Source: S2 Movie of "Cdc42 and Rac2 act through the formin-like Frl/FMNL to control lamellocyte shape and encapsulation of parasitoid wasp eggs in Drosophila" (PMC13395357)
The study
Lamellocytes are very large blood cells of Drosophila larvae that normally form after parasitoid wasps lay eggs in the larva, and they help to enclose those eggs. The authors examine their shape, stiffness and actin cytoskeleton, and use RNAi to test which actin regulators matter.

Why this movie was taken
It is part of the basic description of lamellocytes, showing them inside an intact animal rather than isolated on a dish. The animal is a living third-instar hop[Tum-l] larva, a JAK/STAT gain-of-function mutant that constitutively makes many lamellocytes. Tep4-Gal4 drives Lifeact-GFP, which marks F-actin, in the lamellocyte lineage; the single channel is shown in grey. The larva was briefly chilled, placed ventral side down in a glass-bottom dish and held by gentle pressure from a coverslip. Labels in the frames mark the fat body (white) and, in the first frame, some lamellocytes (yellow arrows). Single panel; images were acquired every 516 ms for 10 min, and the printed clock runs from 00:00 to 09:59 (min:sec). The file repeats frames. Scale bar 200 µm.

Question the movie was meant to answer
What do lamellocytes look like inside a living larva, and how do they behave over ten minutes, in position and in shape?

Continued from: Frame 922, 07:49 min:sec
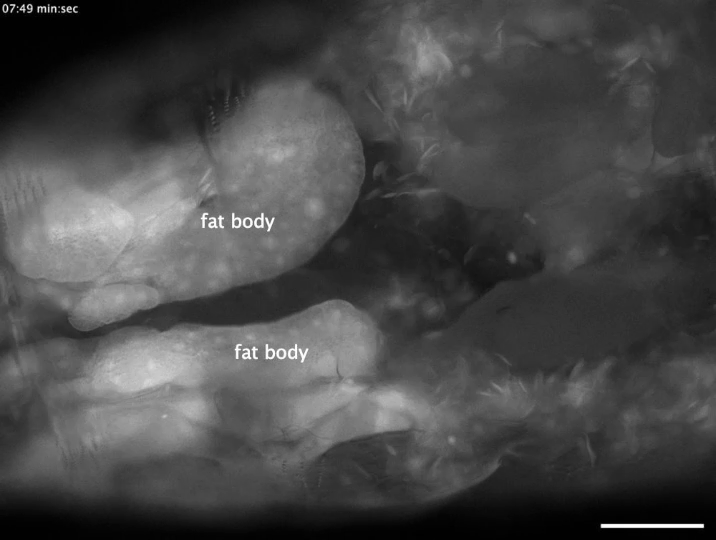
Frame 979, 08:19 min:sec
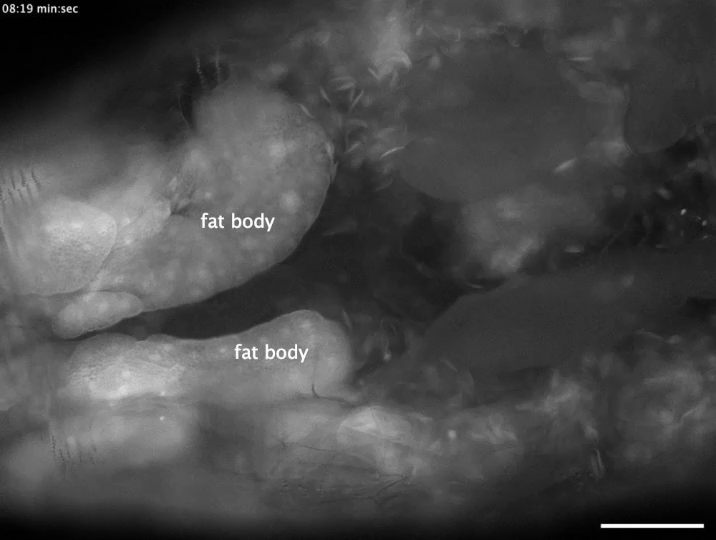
The larva holds its fat body forward, then draws it back in two steps, taking part of the body wall with it. The upper lobe barely moves until 07:54, slips back about 45 µm by 08:05, recovers roughly half and retreats again after 08:14. Both lobes end about 60 µm back. Denticles above the upper lobe shift the same way, and the pocket beside the lower body wall has already closed by 07:54, as expected if a contraction that buckled the wall was released.

Several lamellocyte spindles sit at the lower lobe's tip, against the tissue beneath it, from 08:05 to 08:14 and are gone by 08:19. They may have lodged there briefly, or different cells may have passed through. By 08:19 slivers lie flush along the upper lobe's edge, without evidence of lasting attachment, while spindles and ovals crowd its gap with the dark upper organ. The fan along the lower tissue blurs, probably by moving in depth. No cell visibly changes shape.

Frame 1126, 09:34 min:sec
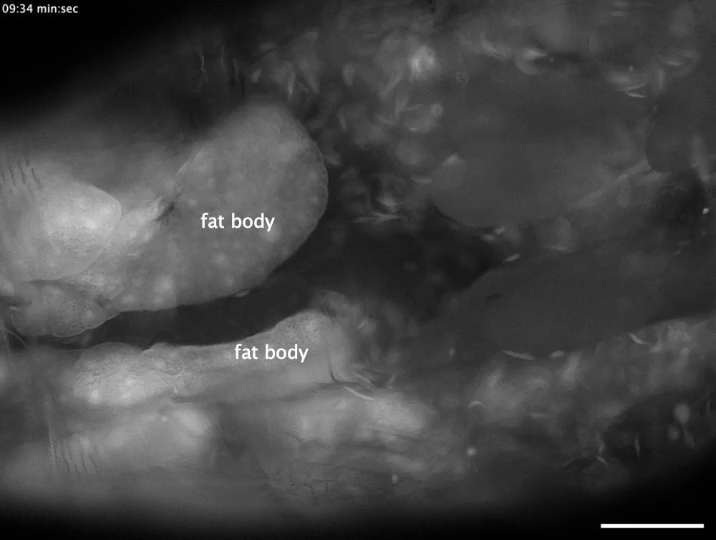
The larva keeps rocking its fat body, with more reversals than steady travel. The upper lobe retreats at about 08:29, 08:41, 08:53 and 09:29, and pushes forward twice around 09:07–09:14; its tip covers about 85 µm between extremes, yet ends only some 20 µm behind its start. The lower lobe's tip ends narrowed and blurred, probably tilted. Tissue between the dark organs becomes a stretched band along the upper one at 09:10–09:22, then loses definition. The lower body wall buckles at 08:31 and again at 09:07–09:10, as expected of repeated contractions.

Some lamellocytes linger here. A clump of broad and hooked bodies gathers just off the lower lobe's tip by about 08:40 and is still there, looser and defocused, at 09:23, so cells can stay together near the fat body for over 40 s without spreading on it. On tissue below, a lens-shaped cell about 50 µm long, with one straight and one bowed edge, can be followed from 08:32 to about 08:53 as it tilts and shifts, and it keeps that outline: a curved disc that holds its form. At 09:34 spindles and broader ovals fill the gap beside the upper lobe, while a pale rounded outline about 55 µm across between the dark organs may be a sheet seen nearly face-on. Long, bowed slivers lie at the lower lobe's tip, and curved ones persist by the upper tissue.

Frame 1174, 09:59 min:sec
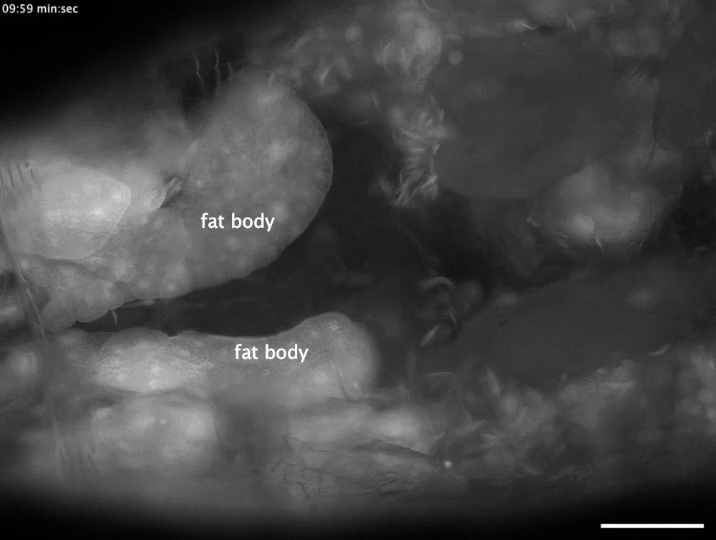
The larva pushes, pulls and pushes its organs again, and the movie ends with its lamellocytes still being carried about. The lower fat body lobe advances about 50 µm by 09:44, snaps back by 09:47 and ends nearly as far forward again, its tip now rounded, so the narrowing at 09:34 was temporary. The upper lobe swings even more, pushing forward by about 55 µm twice, at 09:40 and 09:45, then falling back some 80 µm by 09:50, but ends only slightly ahead. A pocket beside the lower body wall, holding short spindles, opens by 09:43 and is gone by 09:47, again fitting wall contraction and release.

The long bowed slivers at the lower lobe's tip are gone by 09:38, so they were not firmly attached. At 09:59 several hooked and oval lamellocytes hang at the dark lower organ's tip, while many slivers pack along the dark upper organ's edge, resembling the tuft at 07:06; those are probably retained on tissue.

Over ten minutes, free lamellocytes drift as flat or curved discs and others stay on or beside tissue. The few cells that could be followed, for seconds up to about three minutes, kept their form, with outline changes that turning can explain. No visible encapsulation occurs, and no lamellocyte is seen to spread, crawl or actively reshape.

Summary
The larva's open circulation bathes its organs and blood cells in hemolymph, and the larva's own movements stir it. Overactive JAK/STAT signalling supplies lamellocytes without a wasp. From the first seconds, free lamellocytes are displaced too fast for crawling, even while the fat body lobes barely move (00:00–00:03). The lobes rock back and forth by tens of micrometres throughout, often every 10–20 s, with sharp surges and withdrawals around 00:12, 06:15–06:29, 06:48–06:53, 07:07–07:10 and 09:45–09:47. In several of these the body wall shifts too. Such quick reversals fit body wall contraction and release, perhaps aided by the gut, although no contracting muscle is seen. Lamellocytes in open hemolymph are often replaced within seconds, but others stay: one cup-shaped cell beside the upper tissue is the same individual from about 00:25 to 03:46. Loose clumps also hang together off the lower lobe's tip (06:29–07:00, 08:40–09:23). The population therefore includes drifting, clumped and retained cells. No encapsulation is visible.

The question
The movie answers most of it. On position, many lamellocytes drift passively with hemolymph, by up to about 100 µm in a second (04:44–04:52, 07:08–07:10, 07:15–07:21), while others are held on or beside tissue. On appearance, they look like thin spindles, curved slivers, cups, lenses and broader ovals, best explained as thin, often curved discs seen from different angles. On shape, several cells can be followed and keep their form: the cup-shaped cell for about three minutes, a bowed sliver on the dark lower organ (04:08–04:24), a lens-shaped cell (08:32–08:53) and a freely floating looped cell (07:15–07:21). The cell at 07:08–07:10 changes outline and changes back, as a turning disc would. This favours fairly stable, curved discs over soft, actively moving cells, as in this study's movie of isolated lamellocytes, where curved cells largely keep their form for 45 min beside changing plasmatocytes. Fine ruffles are below what this view can show, and most free cells leave focus too soon to test.

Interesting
First, retained lamellocytes gather beside the upper tissue and between the dark organs, whereas on the labelled fat body they at most hover near a lobe tip. Either adhesion is selective or sheltered pockets trap cells; coverslip pressure might contribute. I am fairly sure of the pattern, not the cause. The β-integrin Myospheroid is needed for lamellocytes to adhere to the capsule around wasp eggs (PMC3095607), so its knockdown in lamellocytes, with photoconversion to measure residence time, would test adhesion here.

Second, the curve of a lamellocyte may be built into the cell, since retained cells keep it for minutes and a floating one keeps it without contact. Confidence is moderate, because few cells were followed. Fast volumetric imaging, with and without RNAi against actin regulators, could show what holds the curve.

Third, free lamellocytes sometimes meet at their ends and swing together (06:29–06:43), and a packed patch moves as one body (04:06–04:12). They may stick to each other before any wasp egg is present, though slow local flow or shared tissue could also hold them. Confidence is low to moderate; mixing two differently labelled populations and counting pairs in drawn hemolymph would test it.

